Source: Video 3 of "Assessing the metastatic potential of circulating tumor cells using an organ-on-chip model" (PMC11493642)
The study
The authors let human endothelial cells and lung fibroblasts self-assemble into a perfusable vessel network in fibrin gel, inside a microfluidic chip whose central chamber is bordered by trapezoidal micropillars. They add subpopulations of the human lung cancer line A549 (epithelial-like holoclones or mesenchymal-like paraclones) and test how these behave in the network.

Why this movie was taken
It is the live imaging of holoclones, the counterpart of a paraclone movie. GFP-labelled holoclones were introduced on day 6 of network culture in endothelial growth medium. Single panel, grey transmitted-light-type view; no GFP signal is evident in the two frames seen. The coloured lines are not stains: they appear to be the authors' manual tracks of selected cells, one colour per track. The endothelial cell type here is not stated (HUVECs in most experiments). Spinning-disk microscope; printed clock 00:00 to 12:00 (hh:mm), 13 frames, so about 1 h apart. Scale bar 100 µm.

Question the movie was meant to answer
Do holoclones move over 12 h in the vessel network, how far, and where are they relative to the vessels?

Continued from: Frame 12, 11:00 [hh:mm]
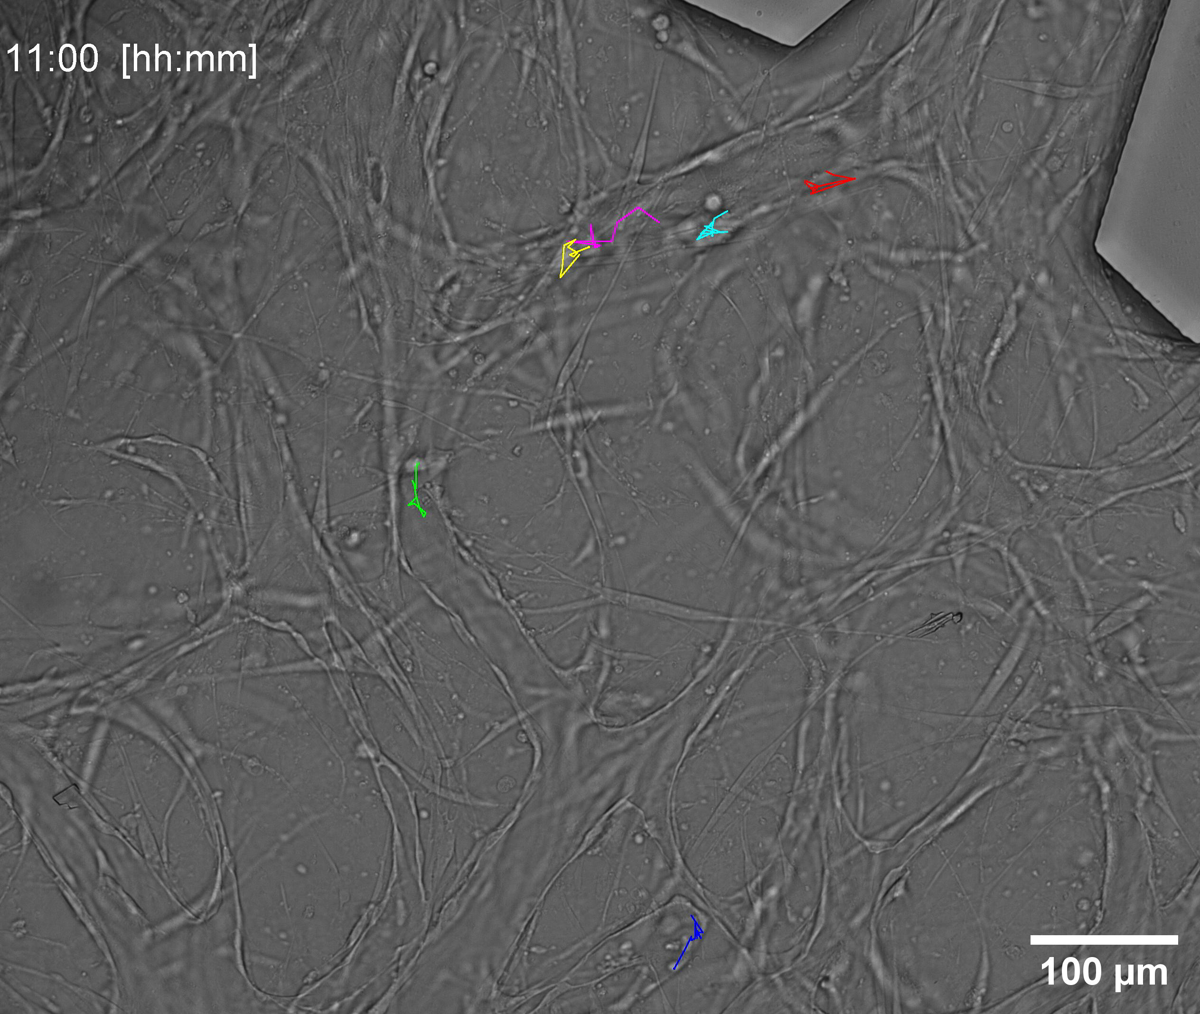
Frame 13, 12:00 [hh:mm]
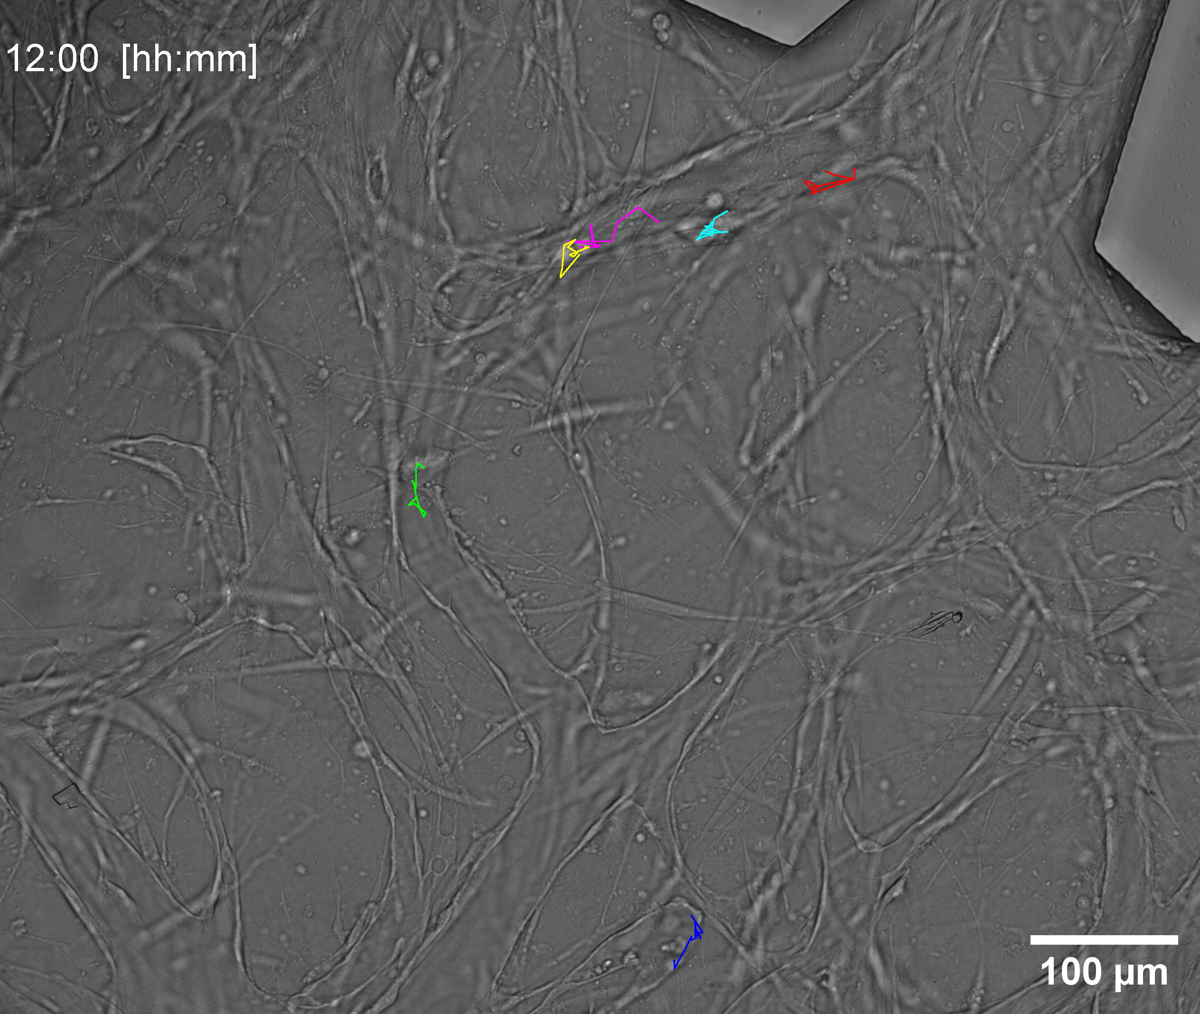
The holoclone cells end the recording still confined to local stretches of the network, with no common direction. In the broad vessel, the tracked cell of the pair steps about 9 µm across its last path, while the row's end cell, the large cell and the cluster cell add little ground. The cell in the first paired-wall channel nearly stops, hooking about 6 µm sideways. The other outlying cell edges back only slightly, so it keeps most of its recent advance along the inner wall. The untracked round cell almost halts and stays round and undivided.

Over 12 h the row's end cell has gained most, roughly 50 µm, and the other tracks span about 30–40 µm. The two outliers have each gained nearly 30 µm, mostly in their late runs. This fits cells held by adhesion or confinement and shifting in bouts.

The vessel layout persists, but the vessels themselves have matured: the channel around one outlier stays at about 40 µm across after widening, and the blunt channel around the other has a continuous, smooth border. Thin strands between vessels, probably fibroblasts, look rearranged, partly through focus. No wall crossing is evident, though a single plane cannot exclude it.

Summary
Endothelial cells and fibroblasts had built a branching network whose paired borders suggest lumen-bearing vessels. At 00:00, compact holoclone cells lay mainly in one broad vessel, as a cluster, a row, a pair and a larger cell or clump. Behaviour then diverged. By 04:00–05:00 the cluster had become elongated bodies along the wall, probably spread on the endothelium, while other cells stayed round and moved in short bouts. At 06:00 one cell rounded up again from the flattened patch. The row's end cell advanced most by 05:00, then shuttled beside the large cell. The outlying cells stayed local until about 09:00–11:00, when each made a brief advance. This independent, stop-and-go movement fits local crawling within confining walls better than steady flow, though nudging by neighbours or endothelium is possible. The vessels were not static: the upper part of one channel holding a tracked cell widened from about 28 to 40 µm between 05:00 and 11:00, and thin strands, probably fibroblasts, rearranged.

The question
The movie answers partly. Holoclones do move: the row's end cell gained roughly 50 µm by 12:00, while the other five tracks span about 30–40 µm, including about 6 µm of early field drift. Frames 03:00, 07:00 and 12:00 show the reversals. Four tracked cells stay along the broad vessel; one outlier lies in a paired-wall channel and the other along the inner wall of a blunt-ended one. No wall crossing is evident, but one focal plane cannot establish whether cells are inside, on or outside vessels. Hourly sampling and missing GFP signal leave cell identities uncertain. In the companion paraclone movie, six tracks span about 30–130 µm (median near 50 µm, against near 37 µm here). Three paraclone tracks exceed every holoclone track, and the other three are as short. That hints that some paraclones travel further, but one field and six cells per state cannot establish a difference. The paraclone cluster also disperses within about 3 h, so early loosening is not special to holoclones.

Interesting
1. A round cell emerges from the flattened cluster at 06:00, compacts to about 10 µm and moves about 32 µm from 07:00 to 12:00, opposite to the row's end cell's net direction, without spreading or visibly dividing. It could be detaching, arrested in division, or riding on moving endothelium. Confidence is high for rounding and movement, low for mechanism. Faster imaging with labelled chromatin, actin and endothelium would test this.

2. The channel around one outlier widens by roughly 12 µm. Lumen dilation, endothelial migration or a tilt of the vessel through the focal plane could do this. It matters because wall motion can carry attached cells. Confidence is moderate for widening, low for cause. Labelled endothelium in z-stacks, with and without tumour cells, would separate these.

3. The pair's track starts on one cell, reaches its round partner by 06:00, then leaps about 30 µm back at 10:00 as the round cell vanishes. This could be contact followed by separation, or a tracking swap. Confidence is low; GFP z-stacks every few minutes with individually coloured cells would decide.

